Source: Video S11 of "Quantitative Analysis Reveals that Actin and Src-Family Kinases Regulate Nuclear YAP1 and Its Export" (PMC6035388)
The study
The authors use photobleaching and mathematical modelling to measure how the transcriptional regulator YAP1 moves within and between nucleus and cytoplasm in cultured mouse mammary fibroblasts, normal (NF1) or carcinoma-associated (CAF1).

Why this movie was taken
It is a FLIP experiment (fluorescence loss in photobleaching) on live CAF1 cells stably expressing YAP1 fused to EYFP. A small square in the nucleus of one cell per row (8x8 pixels, about 4.4 µm²; box, white at left, red at right) is bleached repeatedly between frames. Rows: top, EYFP-YAP1 with tyrosine 357 mutated to phenylalanine (Y357F); middle, wild-type EYFP-YAP1 with 300 nM dasatinib (Abl and Src-family kinase inhibitor); bottom, EYFP-YAP1 with 100 nM latrunculin B (disrupts actin). Left column: EYFP in greyscale; right: the same images in pseudo-colour, apparently blue for low and yellow to red for high signal. An asterisk under the clock probably marks bleaching (not explained). Confocal, 150 frames, about 2 s apart, 0 to 301.30 s. Scale bar 10 µm.

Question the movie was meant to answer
During repeated bleaching at one nuclear spot, how does EYFP signal change over time in the nucleus and cytoplasm of the targeted cell, in each condition?

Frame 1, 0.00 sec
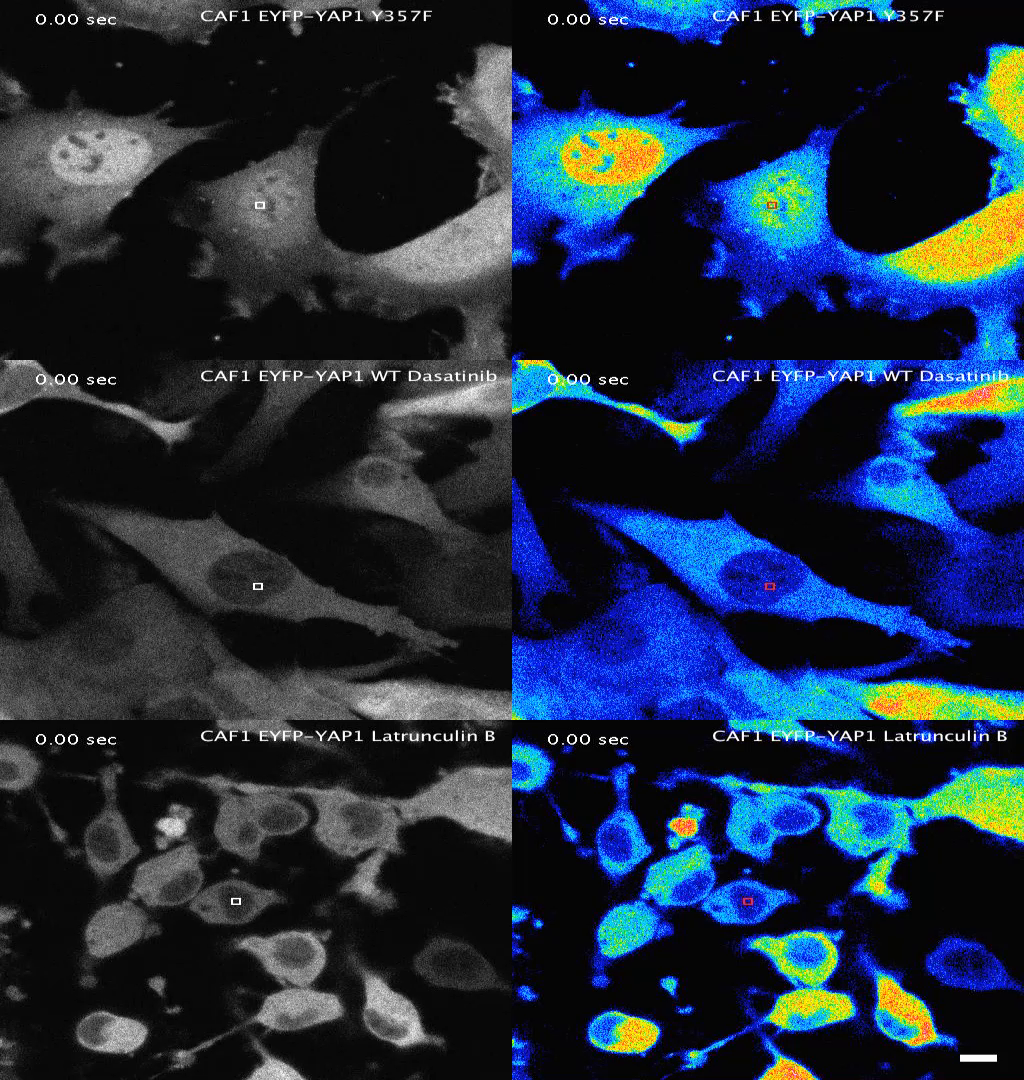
YAP1 is a transcriptional co-regulator that shuttles through nuclear pores; in the nucleus it works mainly through TEAD DNA-binding partners. Other work shows that actin tension and Src-family kinases favour nuclear YAP1, whereas LATS phosphorylation promotes its retention in the cytoplasm. The nucleus-to-cytoplasm ratio reflects the balance of import, export and binding, but not how fast molecules exchange. Repeated bleaching at one nuclear spot will make that spot a sink: mobile nuclear YAP1 should be lost first, and cytoplasmic YAP1 only as fast as it enters the nucleus.

Before any visible loss, the three conditions already differ. Y357F YAP1 is enriched in the nucleus, modestly in the targeted cell and strongly in its neighbour, and is largely excluded from dark patches that are probably nucleoli. Under dasatinib, the targeted cell stays spread and elongated, yet its nucleus holds less YAP1 than its cytoplasm. With latrunculin B, most cells have contracted into small bodies, some trailing thin processes, as expected when actin no longer supports spreading, and many nuclei are depleted of YAP1. Because Y357F remains nuclear while dasatinib-treated cells exclude the wild type, the drug may act through more than Y357, although expression varies between these few cells.

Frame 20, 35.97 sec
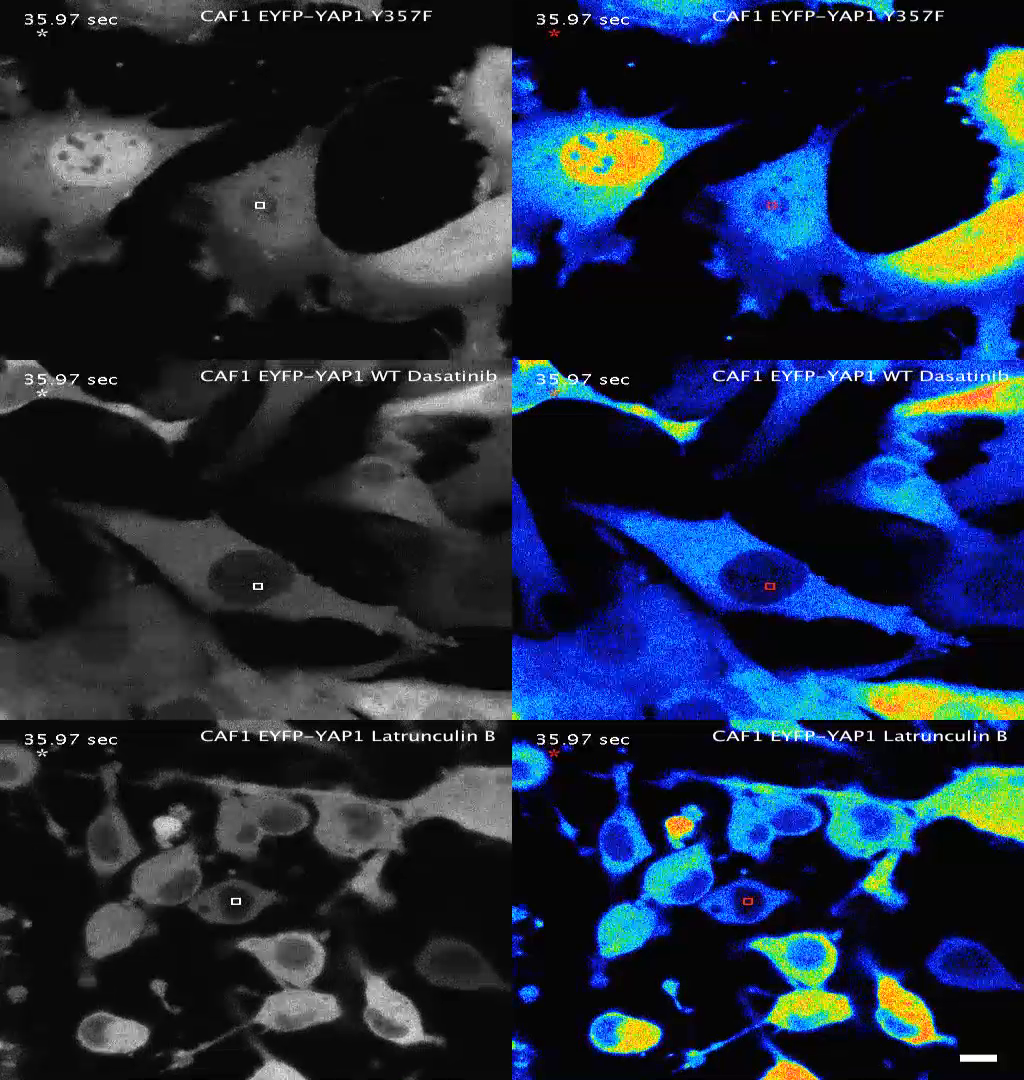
Bleaching at one small spot is now draining YAP1 from well beyond that spot, so much of the nuclear pool must be mobile enough to reach it within tens of seconds. The Y357F nucleus loses about a third of its signal, only slightly more than a tenth of it in the first 10 s, and is now nearly level with the surrounding cytoplasm. Its darkest zone is near the bleach site, suggesting that diffusion, probably slowed by transient chromatin-associated binding, does not fully even out the loss.

Under dasatinib and latrunculin B, the already depleted nuclei lose about a third and nearly half of their signal, rather evenly up to their edges. The sharper step at the nuclear envelope means YAP1 mixes inside the nucleus faster than import replaces it. The targeted latrunculin cell's cytoplasm falls by about a fifth, probably because exchange drains its small reservoir, although in a rounded cell the beam may also bleach cytoplasm directly above and below the nucleus, a problem suspected in other nuclear bleaching work [PMC8313864]. The dasatinib cytoplasm falls only slightly. Untargeted neighbours hold within about 2%, so imaging alone cannot explain these losses. Starting levels and cell sizes differ, so this does not yet rank the transport rates.

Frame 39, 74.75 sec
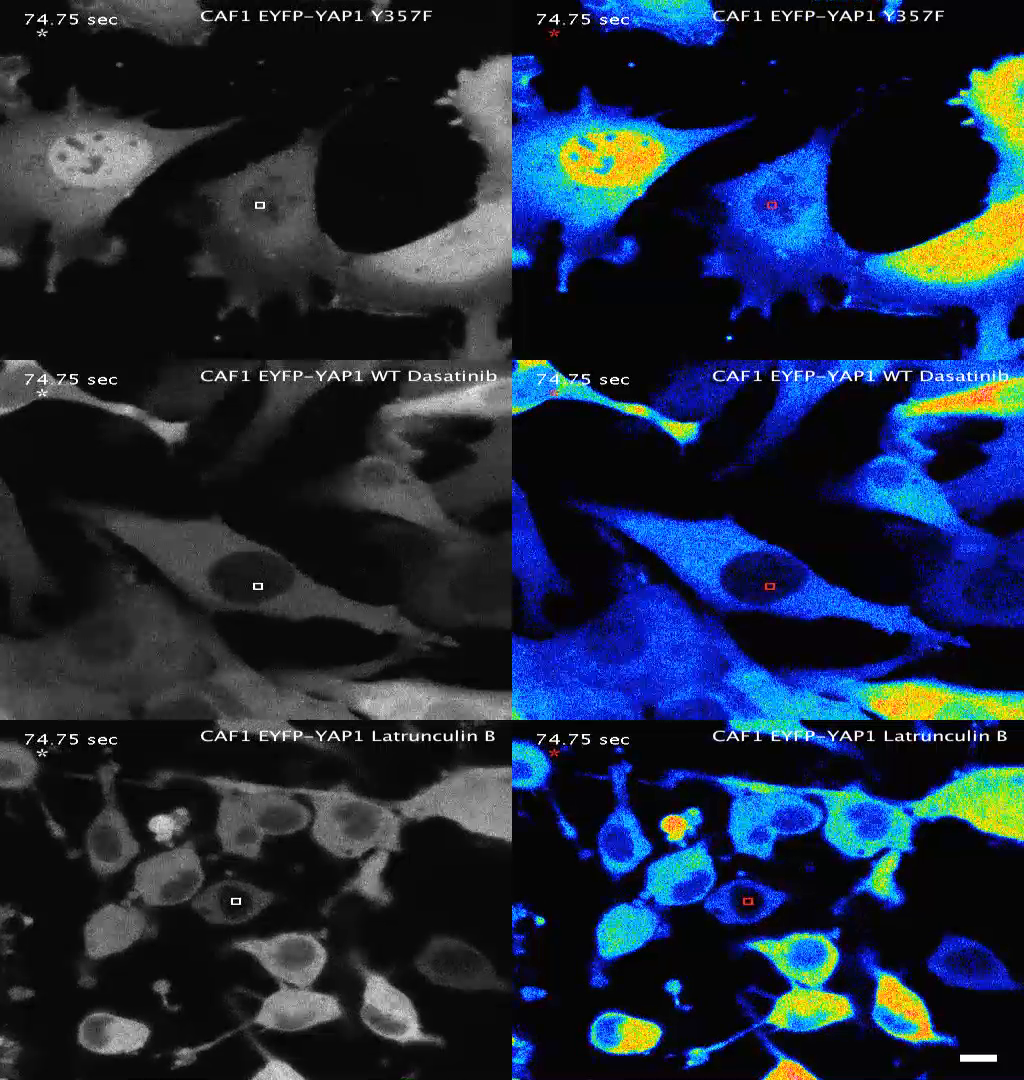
Nuclear draining slows but continues, each targeted nucleus losing roughly another quarter of its remaining YAP1, while the cytoplasm increasingly feeds the sink: each intact EYFP-YAP1 that enters the nucleus can be bleached there, and bleached molecules return unseen. In the Y357F cell the cytoplasm has fallen by nearly a fifth since the start and dims out toward its protrusions, and the nucleus is now level with it or slightly darker. That shallow step suggests import continues to resupply the nucleus, though out-of-focus cytoplasm may add to the nuclear signal.

The dasatinib nucleus has lost half its starting signal, evenly to its envelope, while its cytoplasm retains over 90%. Few intact molecules are therefore bleached relative to that reservoir. Slow import could explain this, but so could fast export that returns molecules before they are bleached, or simply a large reservoir. In other work dasatinib raised LATS-site phosphorylation of YAP [PMC6378979], and YAP1 lacking these sites left the nucleus more slowly [PMC8313864], so fast export is plausible. The small latrunculin cell loses both pools, consistent with YAP1 still crossing the envelope despite actin disruption. Untargeted neighbours remain nearly steady; beside one bright Y357F neighbour, a thin bright edge now lines the margin, probably the start of a ruffle.

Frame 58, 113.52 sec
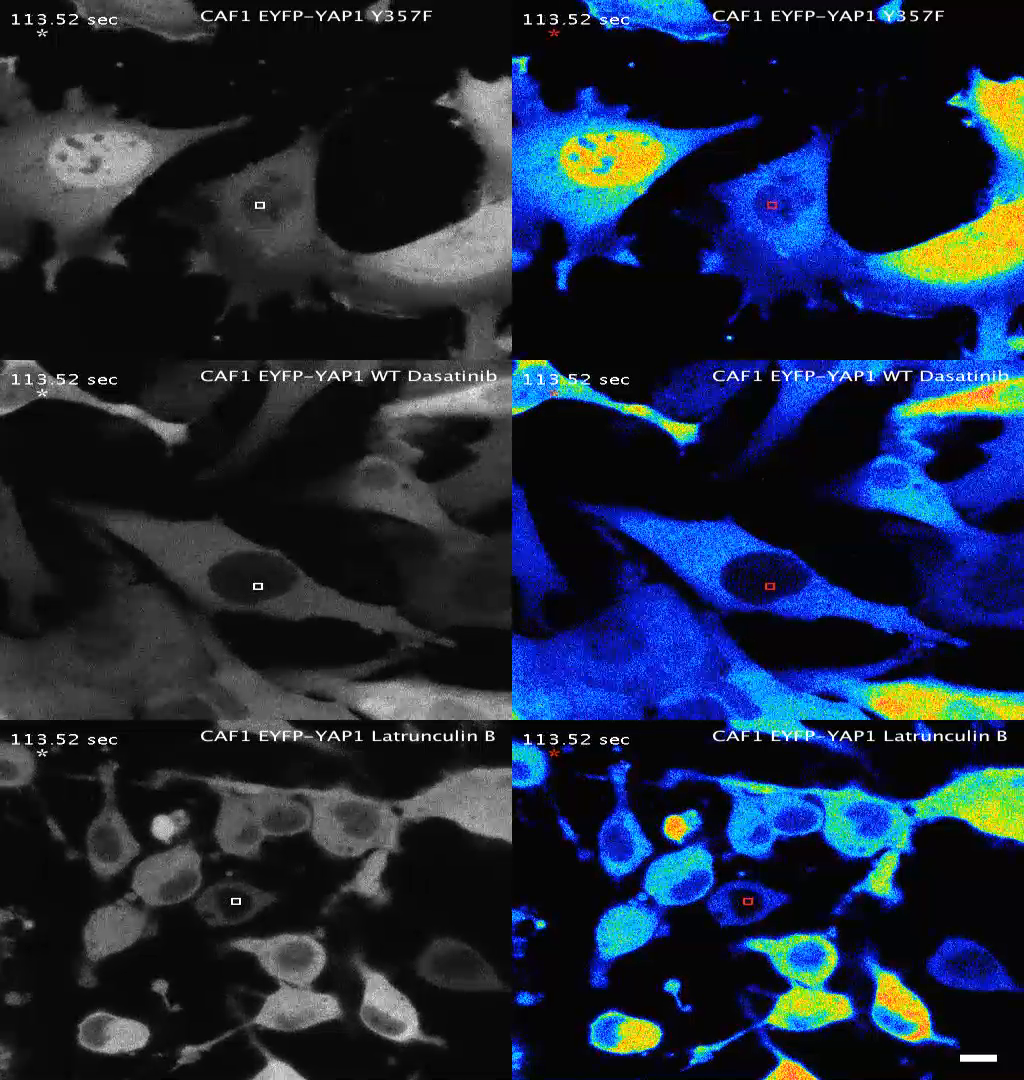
The targeted cells approach a quasi-steady state in which nuclear and cytoplasmic YAP1 fall together, because bleaching removes intact molecules about as fast as exchange delivers them. In the Y357F cell the nucleus loses about a sixth of its signal and the cytoplasm about a twelfth, and the step between them stays shallow, as expected if exchange across the envelope keeps the two pools coupled. The brighter cytoplasm on one side of the nucleus is probably just a thicker part of the cell.

The dasatinib nucleus still darkens by about an eighth, while its cytoplasm falls only about 4%, so little YAP1 is being lost through the sink relative to the size of that reservoir. The latrunculin cell drains fastest: its cytoplasm loses nearly a fifth and stands just under 60% of its starting level, around a nucleus at about a third of its own; its small volume probably helps. Neighbours, including the nuclear-enriched Y357F cell, keep their distribution and nearly all their signal. At the bright neighbour's margin the edge spreads into a dim sheet and then lifts again as a bright line, so ruffling there recurs, and a small bright body among the latrunculin cells rounds up.

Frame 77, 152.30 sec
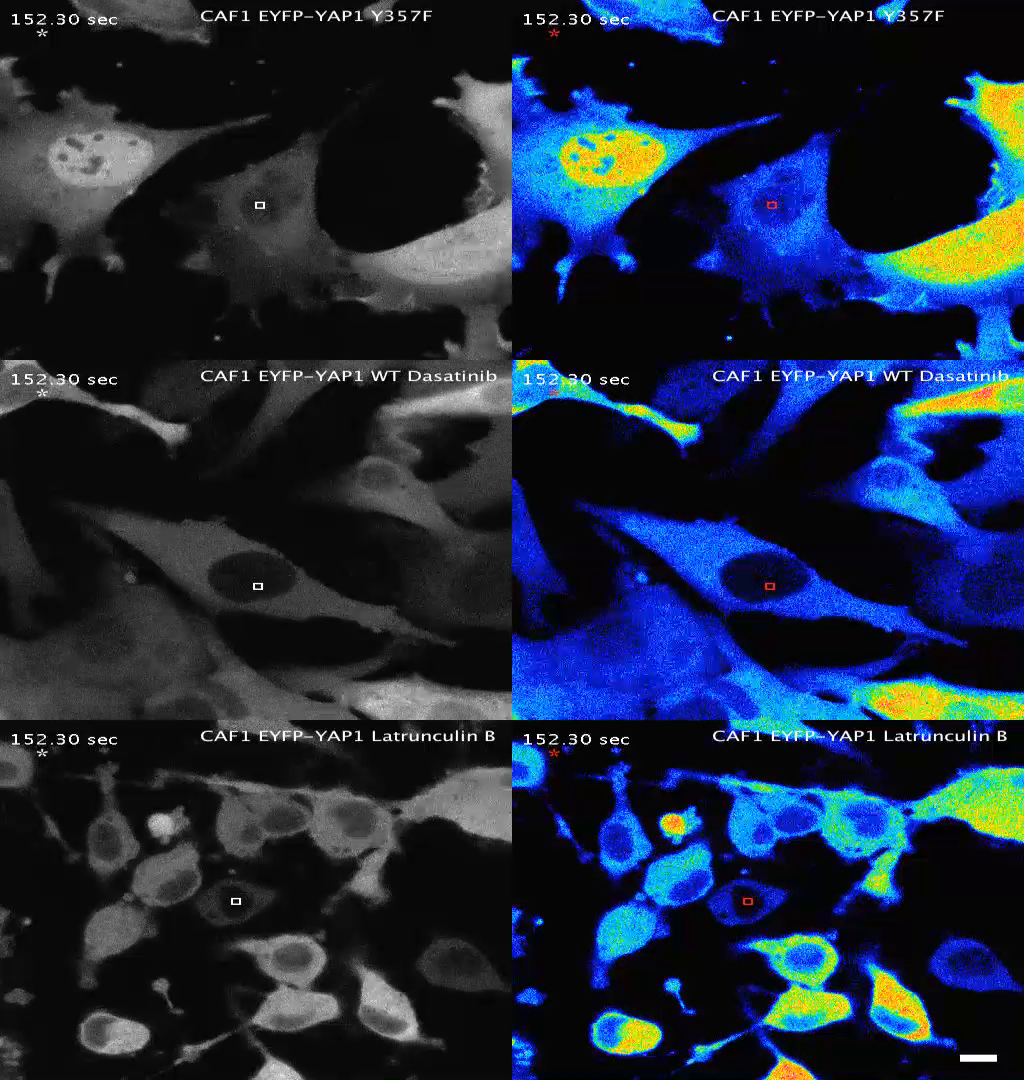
The targeted cells keep draining, each at its own pace. As intact cytoplasmic YAP1 becomes scarcer, fewer molecules reach the nuclear sink per second, but the loss is far from over. The latrunculin cell changes most: both its pools lose about a quarter of their remaining signal, leaving its cytoplasm below half its starting level. The Y357F cell loses about a tenth in each compartment, and its thin outer protrusions dim and partly withdraw, while the step at the nuclear envelope stays shallow. The dasatinib nucleus darkens further, to about a fifth of its cytoplasm, yet that cytoplasm still keeps about 85% of its signal.

The untargeted Y357F cells keep their strong signal while remodelling their edges: the nuclear-enriched neighbour has been lengthening its thin process since the start and adds about 5 µm in this interval, and a thin edge beside the bright neighbour unfolds into a ruffle-like sheet. These cells are evidently alive, probably with working actin. Most latrunculin cells barely change shape, consistent with disrupted actin.

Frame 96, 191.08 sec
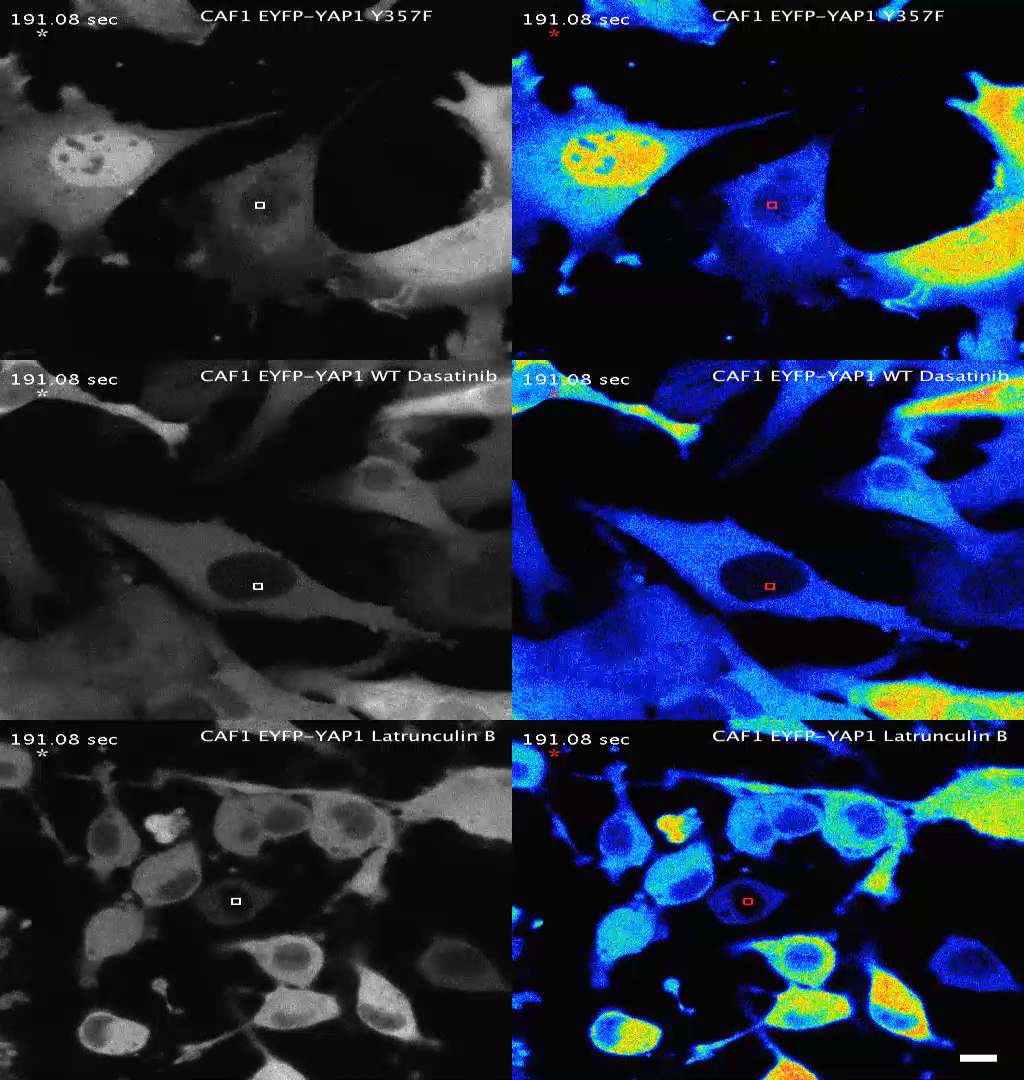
The targeted cells continue to lose signal slowly, as expected while exchange keeps delivering intact YAP1 to the bleached nuclei. The Y357F cell loses almost a tenth from both pools, still with only a shallow step at the nuclear envelope, so the two are evidently falling together. The dasatinib nucleus is now nearly flat at about a fifth of its cytoplasm, which falls only about 4%; this long-lived contrast fits little net delivery to the sink, through slow import or quick re-export. The latrunculin cytoplasm falls by another seventh and holds a little over a third of its starting signal.

Cell edges also change clearly. Beside the bright Y357F neighbour, the thin sheet folds into bright, curled ridges, as a membrane ruffle does when actin assembly lifts it; the extra signal is probably thicker cytoplasm in the optical section, not YAP1 recruitment. In latrunculin, the small, bright, rounded cell or fragment splits into several lobes. This resembles blebbing, perhaps in a dying cell with some cortical contractility left.

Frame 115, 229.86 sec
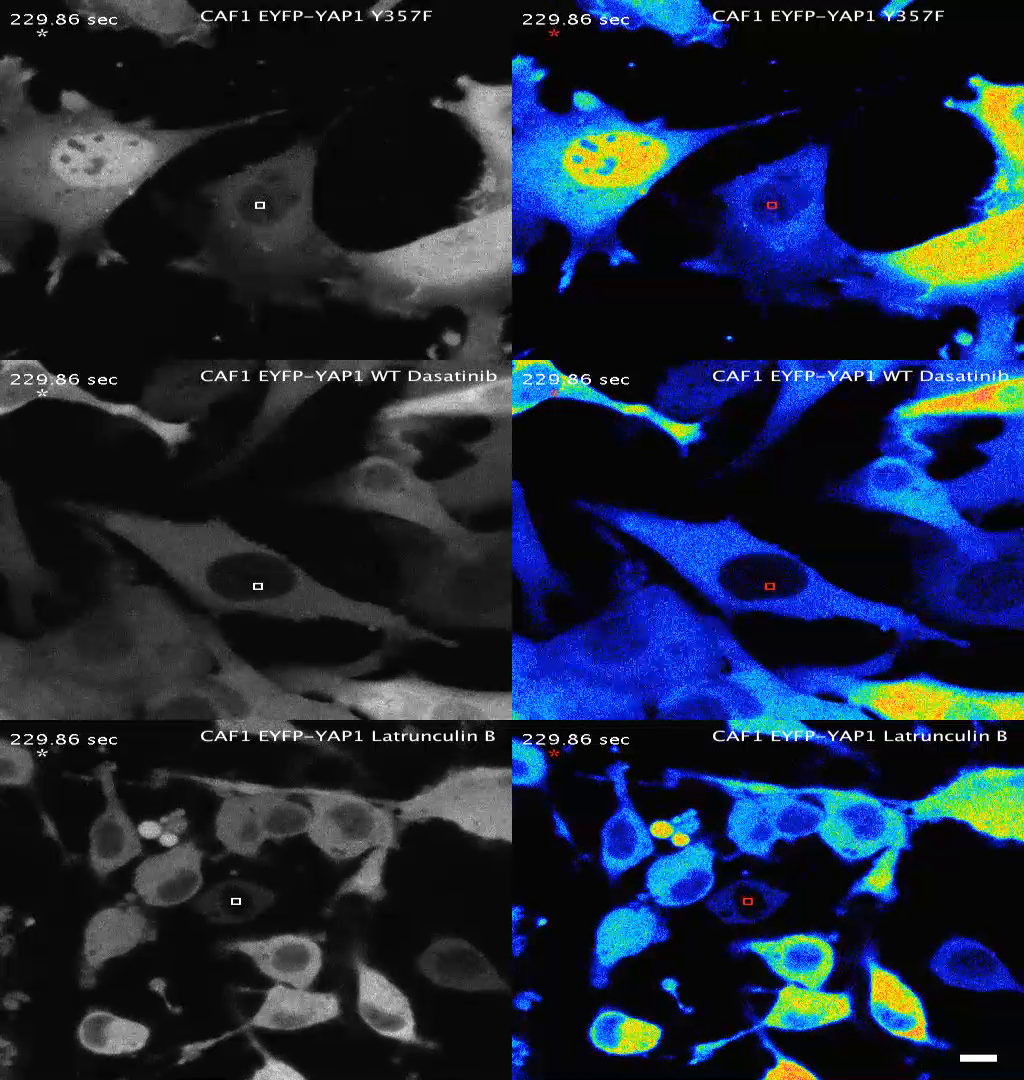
The slow exchange-limited drain is still running. The Y357F cell loses a little under a tenth of its remaining signal in nucleus and cytoplasm alike, so the shallow step persists and still fits close coupling across the envelope. The latrunculin cytoplasm falls by about a seventh, to roughly a third of its starting level, far more than its untargeted neighbours. The dasatinib cell changes least: its cytoplasm drops about 4% and its sharp nuclear boundary persists, because its nuclear pool mixes with the bleach spot far faster than its well-filled cytoplasm refills it.

The cell edges keep moving. Beside the bright Y357F neighbour, the curled ridges thin out and largely fade back into a flat, dim margin, with one short ridge left. They rose and collapsed in little more than a minute, within a margin that has ruffled repeatedly. The signal fading with the fold fits thicker cytoplasm rather than YAP1 recruitment. The nuclear-enriched neighbour's process lengthens further and then thins unevenly near its tip. In latrunculin, the lobed body resolves into two bright spheres beside a dimmer cluster of small ones. This strengthens the reading of blebbing or fragmentation, possibly apoptotic, though one optical section cannot show whether the lobes have separated.

